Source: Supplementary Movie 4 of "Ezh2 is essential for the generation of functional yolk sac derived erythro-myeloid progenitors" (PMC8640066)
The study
The authors ask what the histone methyltransferase Ezh2 does in yolk sac blood formation, using mouse knockouts and mouse embryonic stem cells differentiated in vitro. In the culture system, FLK1+ cells (enriched for hemangioblasts) are isolated from day 3 embryoid bodies and plated, where they can go through hemogenic endothelium towards blood progenitors.

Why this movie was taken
It shows a FLK1+ blast monolayer culture treated with the Ezh2 inhibitor GSK126 (1 µM in these cultures) at day 1; a companion movie shows the DMSO control. Single panel, greyscale transmitted light from an IncuCyte Zoom, with no fluorescent marker. Printed field 1.70 x 1.27 mm, scale bar 300 µm. The printed clock runs from day 0, 0:00 to day 1, 22:40, about 20 min per distinct frame judging by the frame count. Whether clock zero is plating or drug addition is not stated. The yellow arrow was added by the authors; the movie caption does not explain it.

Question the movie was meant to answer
How do the shape, number and arrangement of the cells change over time when Ezh2 is inhibited?

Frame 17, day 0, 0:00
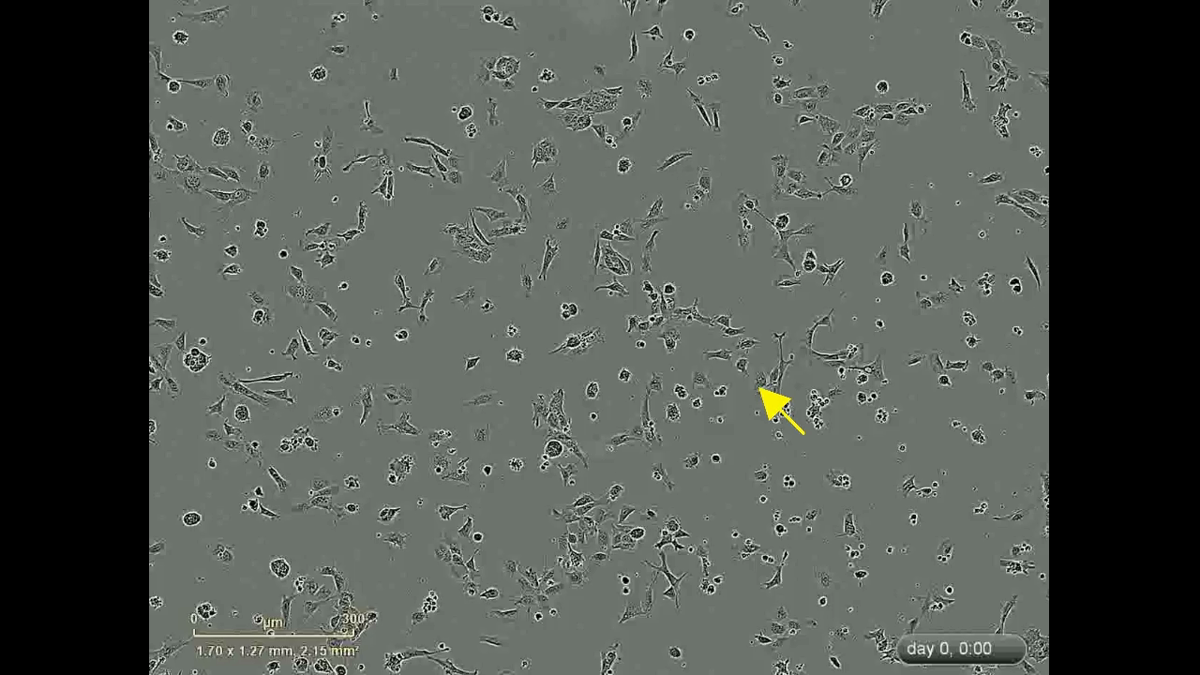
FLK1+ mesoderm cells, enriched for hemangioblasts, are settling into a sparse monolayer from which both endothelium and blood can arise. In other work on such cultures, these cells proliferate and gather into tight clusters of hemogenic endothelium. Some then undergo endothelial-to-hematopoietic transition, loosening their junctions, rounding up and releasing as blood progenitors, while others become endothelium or smooth muscle-like cells. Ezh2, the catalytic subunit of PRC2, places H3K27me3 on genes to be kept silent. GSK126 blocks that methylation, so the test is whether these fate choices depend on it. Existing marks fade only through cell division and demethylation, so any effect should probably build over hours to days.

At clock zero the cells have not formed a continuous layer: flat, spindle-shaped and branched cells have gripped the substrate, alone or in loose groups, with wide bare gaps between them. Their protrusions suggest active spreading and migration. Many rounded cells sit among them, but without a marker these could be unattached, dividing, dying or early blood cells; the knobbly, fragmented ones are probably dying. The authors' arrow points to a thinly spread cell beside an elongated neighbour. Nothing here can yet be attributed to the inhibitor.

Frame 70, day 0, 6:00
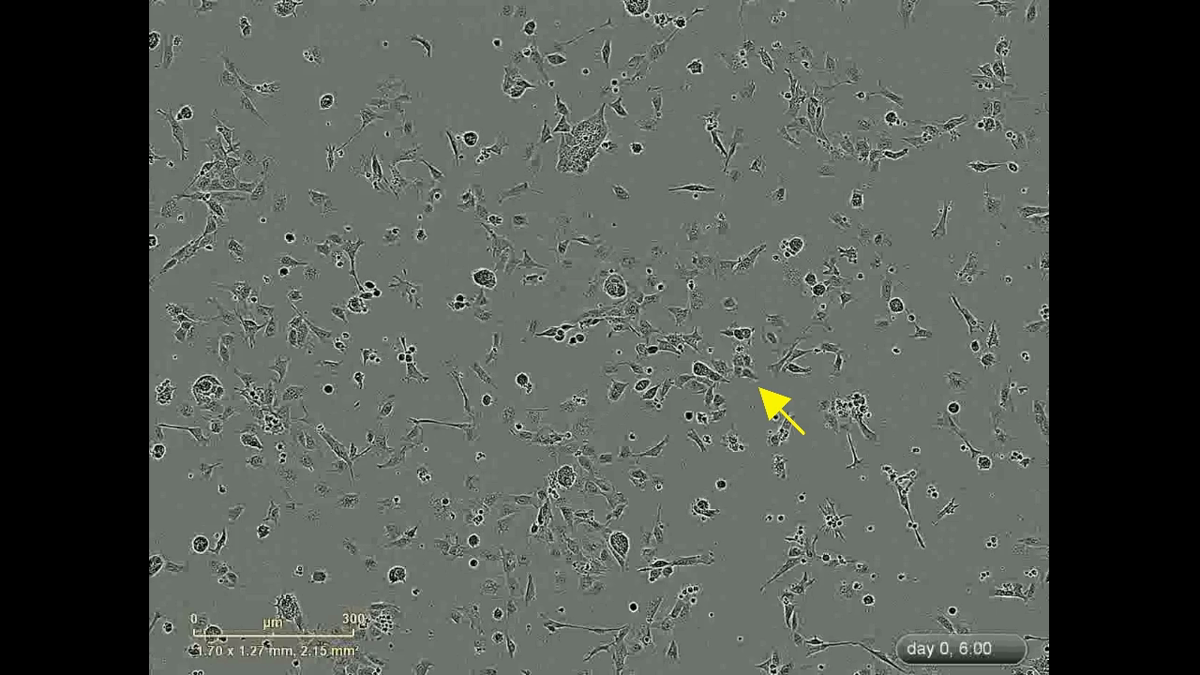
The attached mesoderm cells are migrating and reshuffling, and they begin to fill the field only slowly. Over six hours spindle-shaped and branched cells shift position and change their protrusions from hour to hour, which is actin-driven crawling, while textured, cell-covered area rises only from about 36% to 44% and wide bare gaps remain. Contacts are mostly short-lived: above the arrow, cells gather, loosen and regroup, ending as a loose chain and patch whose edge reaches the arrow tip. The arrow stays fixed while cells move past it, so it probably marks a site rather than the single flat cell I described earlier.

One group in the upper part of the field holds together and ends as a compact patch, which could reflect stronger cell-cell adhesion, an early step toward a hemogenic endothelial cluster; shape alone cannot prove that identity. Above and left of the arrow, another small group rounds into a smooth sphere by about 2:20-3:00. Near it, a rounded clump opens into about three round cells by 2:20 and six by 4:20, too fast for division alone, so they probably unpacked from the clump. There is no wave of release or death. This early motility cannot be assigned to Ezh2 inhibition without the control.

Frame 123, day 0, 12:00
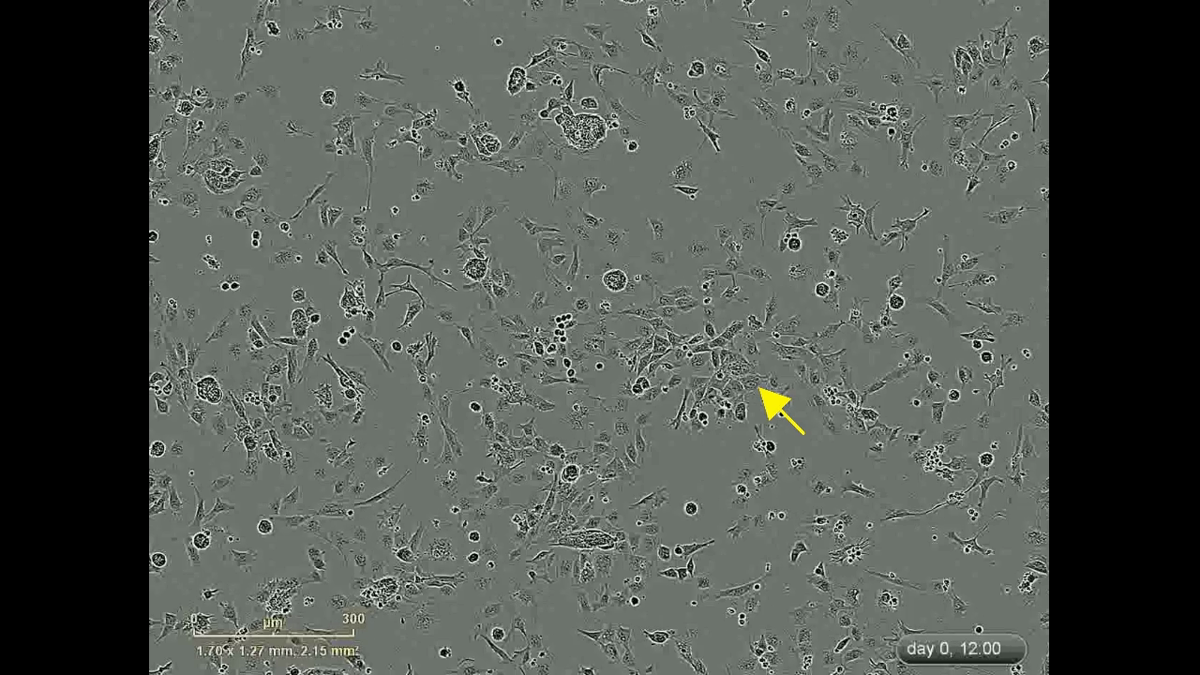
The mesoderm cells are moving from passing contacts to lasting association. Beside the arrow, the loose chain thickens over these six hours into a broader patch of flat and spindle-shaped cells that keep changing shape and neighbours but stay together, so crawling continues while contacts hold longer. Cadherin-based adhesion is a likely cause. Arriving cells and local division could both feed the patch, and the frames do not separate them.

The compact group in the upper field behaves differently: its ragged outline draws in to a smooth, rounded border, suggesting strong cohesion and contractile tension. A looser group near the upper left also tightens. Such compaction would fit hemogenic endothelial clusters, but shape cannot confirm that fate. The arrowed patch remains looser, with its cells individually outlined.

Left of the patch, the small group of round cells grows from about six or seven to a dozen or more, probably by division, with some cells joining from nearby. These cells are round before the arrowed patch has compacted, so they arise separately from it. Cover by attached cells rises to about 55%, though wide gaps persist below the arrow. Assembly therefore proceeds in GSK126; whether its pace is altered needs the control.

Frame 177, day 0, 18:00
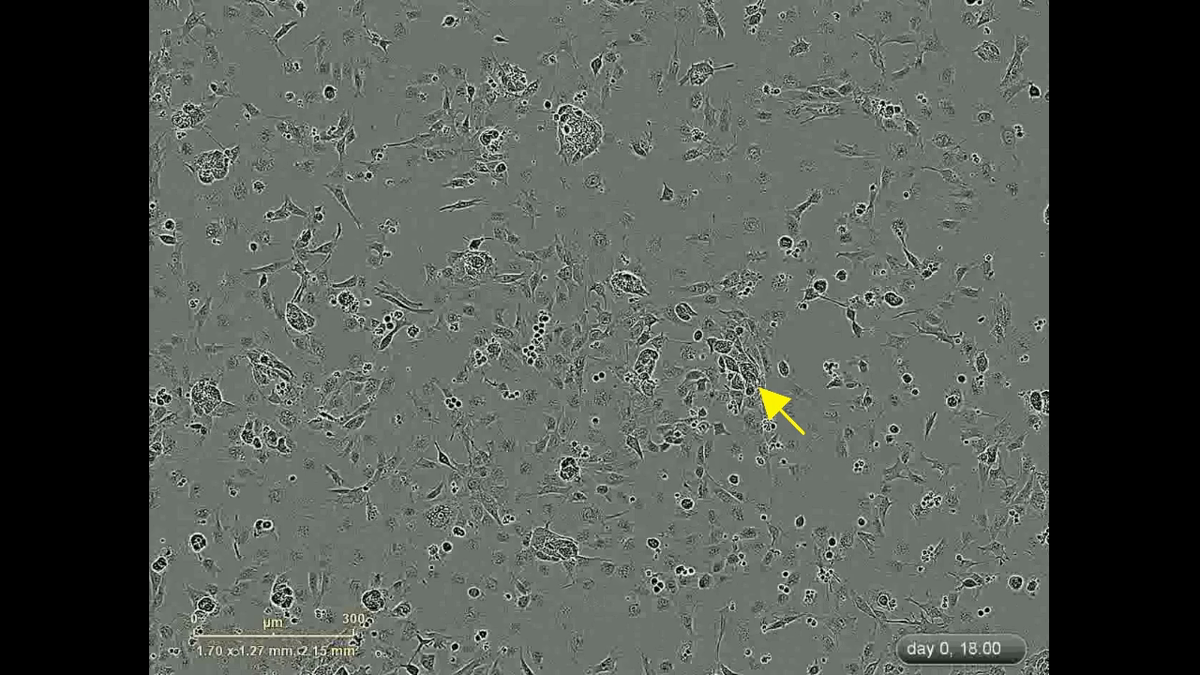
The mesoderm cells beside the arrow are condensing from a flat patch into a compact cluster. Most of the change is fast: within about two hours the loosely spread cells draw into a narrow band, and over the next four hours it becomes a shorter, broader group of plump, sharply outlined cells. Their stronger edge contrast suggests they are thicker and less spread, as expected if cell-cell adhesion and actomyosin tension now outweigh grip on the substrate. A second tight group forms just beside it. This resembles hemogenic endothelial cluster assembly, though identity remains unproven.

Compaction is not one-way. Two rounded aggregates near the middle of the field spread or elongate, and the upper group becomes teardrop-shaped, then broad and irregular, so its earlier smooth border was transient.

Small round cells form a longer string left of the arrowed cluster; gathering, division or early blood formation could explain it, and I see no clear release from the clusters. Clusters therefore still form in GSK126, while bare gaps persist between them.

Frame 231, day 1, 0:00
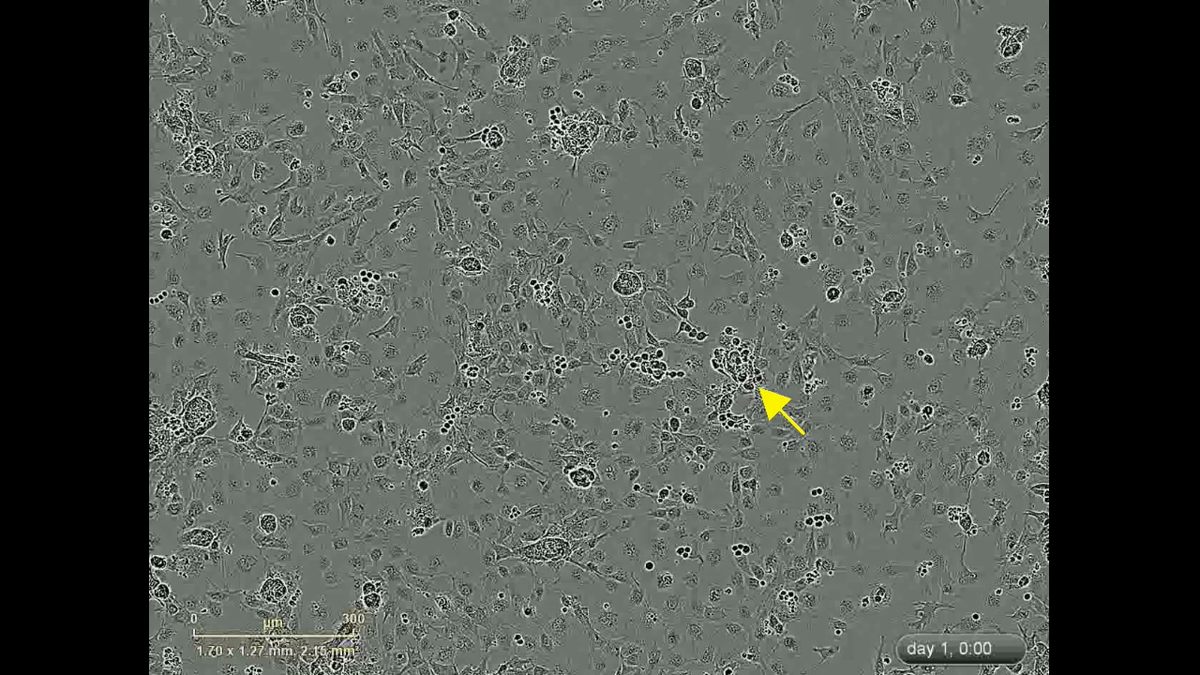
The cells around the rim of the arrowed cluster are now rounding up, which looks like endothelial-to-hematopoietic transition. For about three hours they stay a tight, elongated cluster. From about 21:40-22:20 small, round, sharply outlined cells appear along its edge, and by day 1, 0:00 they ring it on most sides while a granular, cohesive core remains. The adjacent cluster likewise gains a string of round cells, and those along the edge of the upper group, a few of which were already there, become more numerous. In this culture system hemogenic endothelium forms adhesive cores, and RUNX1, through GFI1 and GFI1B, silences endothelial and adhesion genes to give round, non-adherent cells (PMC4993433), so early blood formation is probable here. Mitotic rounding or death could contribute, but so many smooth, grouped cells make either a poor sole explanation. Most stay beside their cluster, so release is not yet evident.

Rounding is not synchronous: the compact sphere above and left of the arrow, irregular until about 21:00, closes its outline again and sheds no round cells. Flat cells meanwhile cover more of the substrate, about 74% against 62% six hours earlier, probably by division and spreading. Ezh2 inhibition has therefore not blocked rounding, but whether it speeds or increases it needs the control.

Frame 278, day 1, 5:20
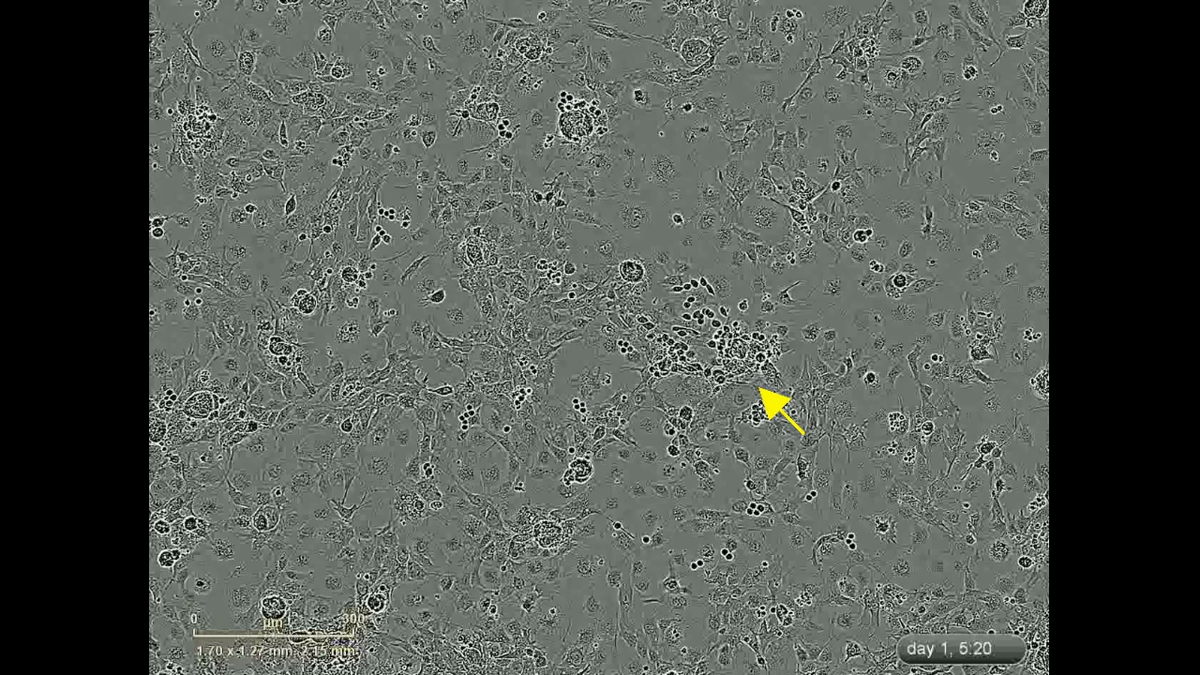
The rounded cells beside the arrow are increasing and beginning to spread into a loose colony, as expected if newly formed blood progenitors divide and lose adhesion to their cluster. The neighbouring string first re-gathers into a ball by about 1:00-1:40, then reopens from 2:40; by 5:20 its cells nearly join the arrowed group. Above them, a few thick, elongated cells become a scatter of separate oval and round cells, probably by detaching and dividing, though incoming cells could contribute. This is the best evidence so far for release, but blood identity remains unproven.

Rounding is not uniformly progressive: the round cells just below the arrowed cluster become less distinct by 2:40, through respreading or departure. The upper cluster keeps a compact core bordered by round cells, and the smooth sphere above and left of the arrow stays closed. Flat cells form a denser, still gapped network, so adherent and rounding populations coexist under GSK126.

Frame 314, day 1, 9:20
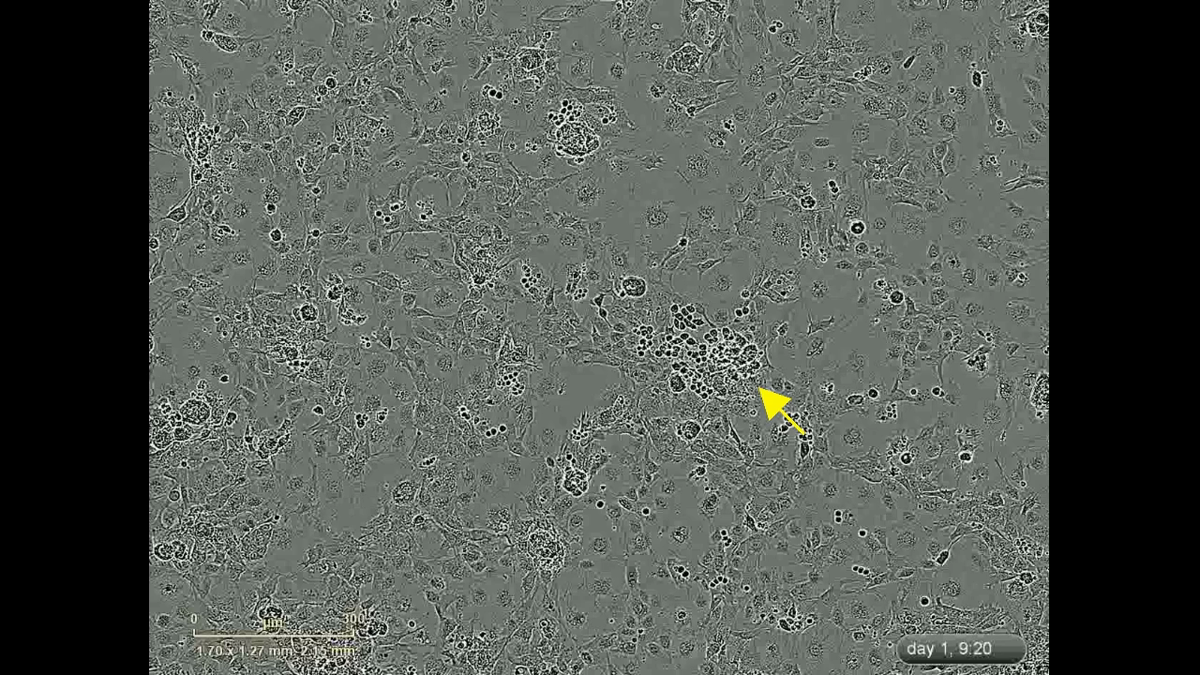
The round cells beside the arrow are consolidating into one colony rather than dispersing. At 5:20 two groups and a scatter of oval cells above them partly enclosed a gap; over the next two to three hours the cells shift and the gap fills, and by 9:20 the groups form a continuous, grape-like patch. The oval cells become rounder and join its upper edge. Division and continued rounding of attached cells probably both add to the patch, though neither can be counted here. This weakens my reading of the earlier scatter as release: those cells had separated from one another but stayed local, perhaps still held by weak adhesion or resting on the flat cells beneath.

The upper cluster gains round cells along its top and side while keeping a cohesive core, so a similar transition probably proceeds there. The smooth sphere above and left of the arrow remains closed, and a granular, flatter cluster farther below stays cohesive without shedding obvious round cells. Under GSK126, putative blood formation remains confined to some clusters.

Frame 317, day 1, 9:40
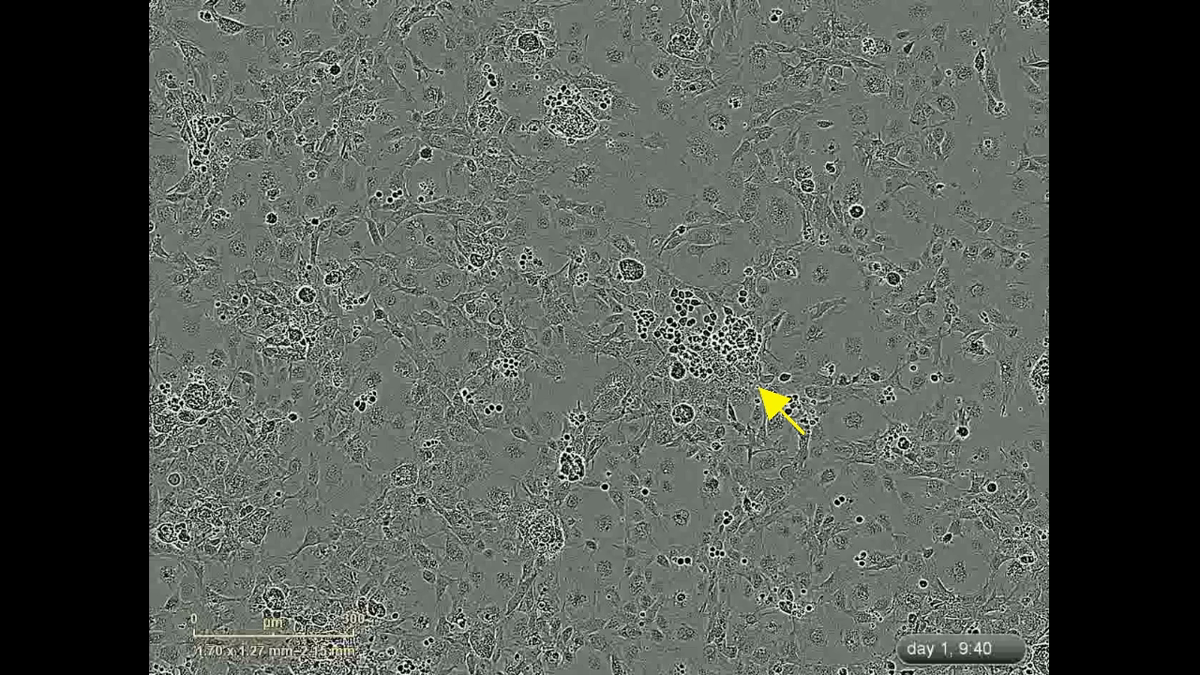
The putative blood progenitors beside the arrow remain one local colony, with little net progress in 20 minutes. The whole field shifts together, so the wider space between colony and arrow tip is not migration. Allowing for that, the upper and left lobes keep their places, and the scattered doublets and triplets also stay near their previous neighbours. Weak adhesion to each other or to flat cells probably holds these round cells, since freely floating cells would be expected to rearrange more.

Two smaller clusters below the colony change most: one takes a rounder, smoother outline, while the other becomes more sharply bounded, with individual cells more distinct. Actomyosin contraction and stronger cohesion could do this within minutes, though a focus change could also sharpen their edges. The closed sphere above the colony stays intact and sheds no obvious cells. I see no burst of division, death or release, and so short an interval reveals nothing specific to Ezh2 inhibition.

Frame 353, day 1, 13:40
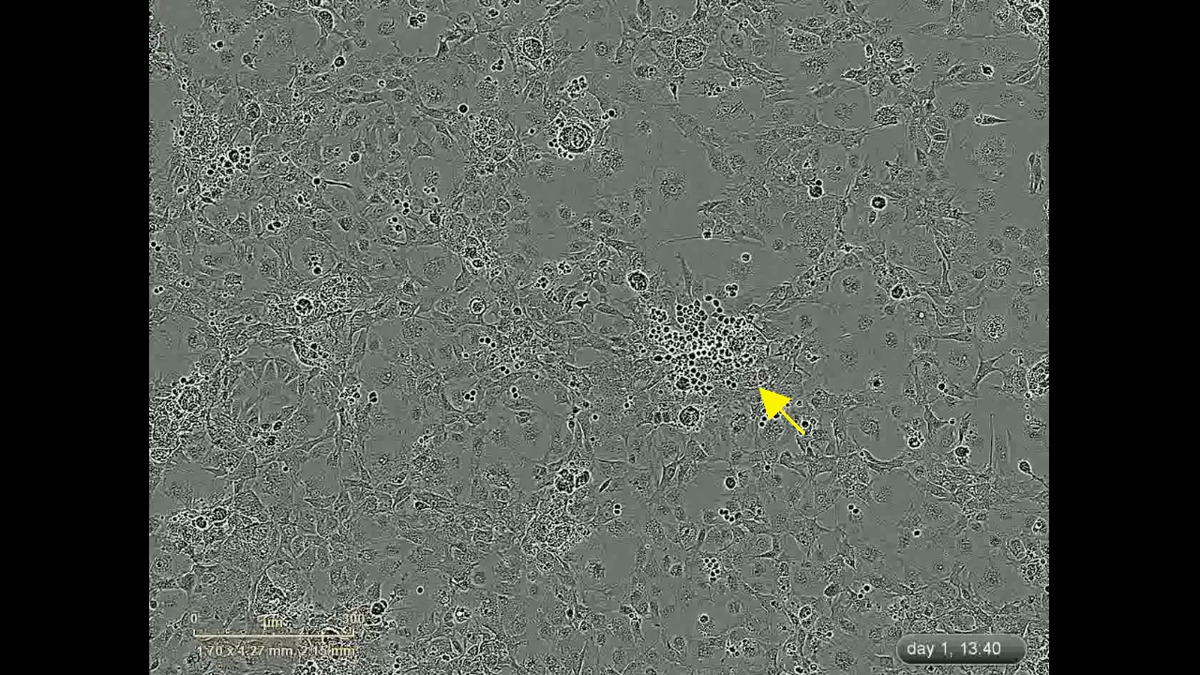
The putative blood progenitors beside the arrow are probably multiplying within their colony. The last open space between lobes closes, and by 13:40 many smaller, evenly round cells pack an area of similar extent; an approximate count rises from about 85 to 125. Division without dispersal would explain this, though continued rounding of attached cells could add to it. A round-cell group well below the colony shows both routes to growth. It stays at about five cells until 11:20, while two large round cells beside it become four smaller ones between about 10:20 and 11:20, the pattern expected of division, and then join it to make roughly eight. Flat, spindle-shaped cells keep bordering the colony and may anchor it.

Other clusters diverge. The smooth cluster just below the colony frays at its edge, whereas the upper one tightens into a rounded core with fewer round cells on its surface; those cells may have left or been drawn back in. The sharply bounded cluster farther below loosens again, so its earlier tightening was transient, and the granular one beneath it spreads. The closed sphere above the colony persists. Expansion therefore proceeds under GSK126, but remains localized.

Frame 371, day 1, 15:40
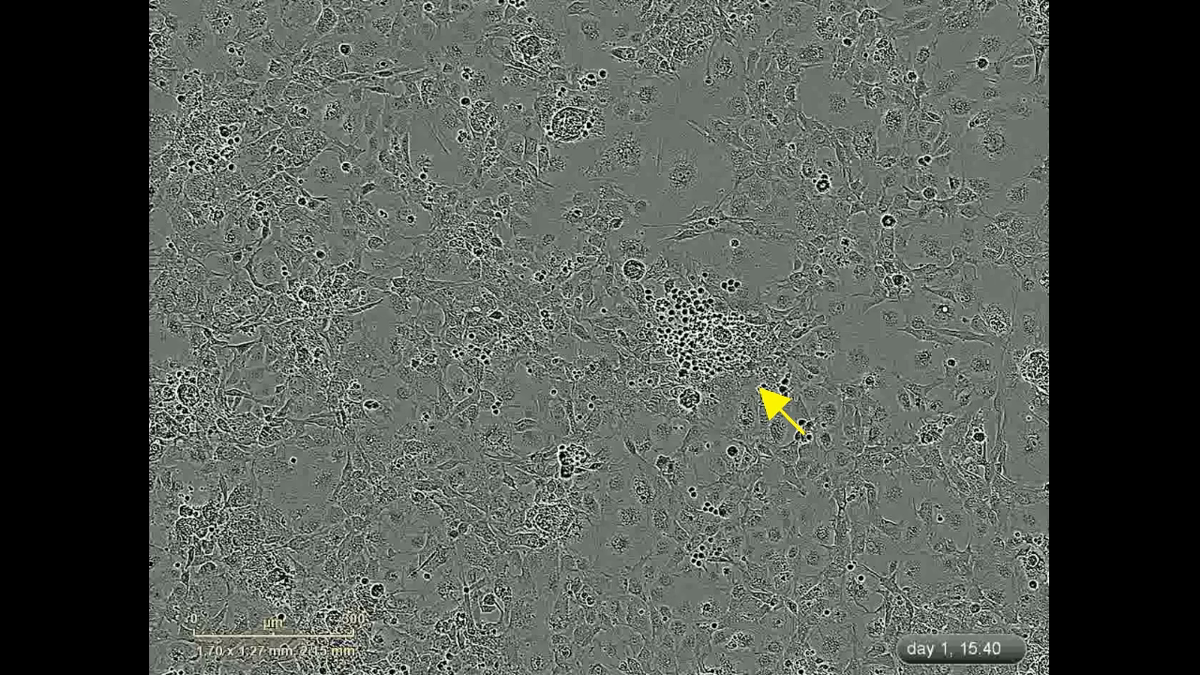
The putative blood progenitors beside the arrow stay together as one colony, so the last two hours bring rearrangement rather than clear expansion or release. Discrete round cells still fill the side away from the arrow. On the arrow side a rounded, granular core about 35 µm across shows clearly from about 15:00. A core has been visible intermittently on this side since the arrowed cluster began to round, so it is probably what remains of that adherent cluster, uncovered as round cells shift off it, rather than cells newly drawn together. Other work describes comparable hemogenic endothelial cores in these cultures (PMC5868988). Much of the wider gap to the arrow tip is shared field drift.

The upper cluster broadens and its core looks less sharply compact, with round cells along one side, so its earlier tightening was also transient. The small cluster farther below alternates between a fused mass and separate round cells, showing that its cell contacts are dynamic; the granular cluster beneath it draws in again. The closed sphere remains intact. Under GSK126, rounding thus coexists with reversible clustering, and most round cells remain local.

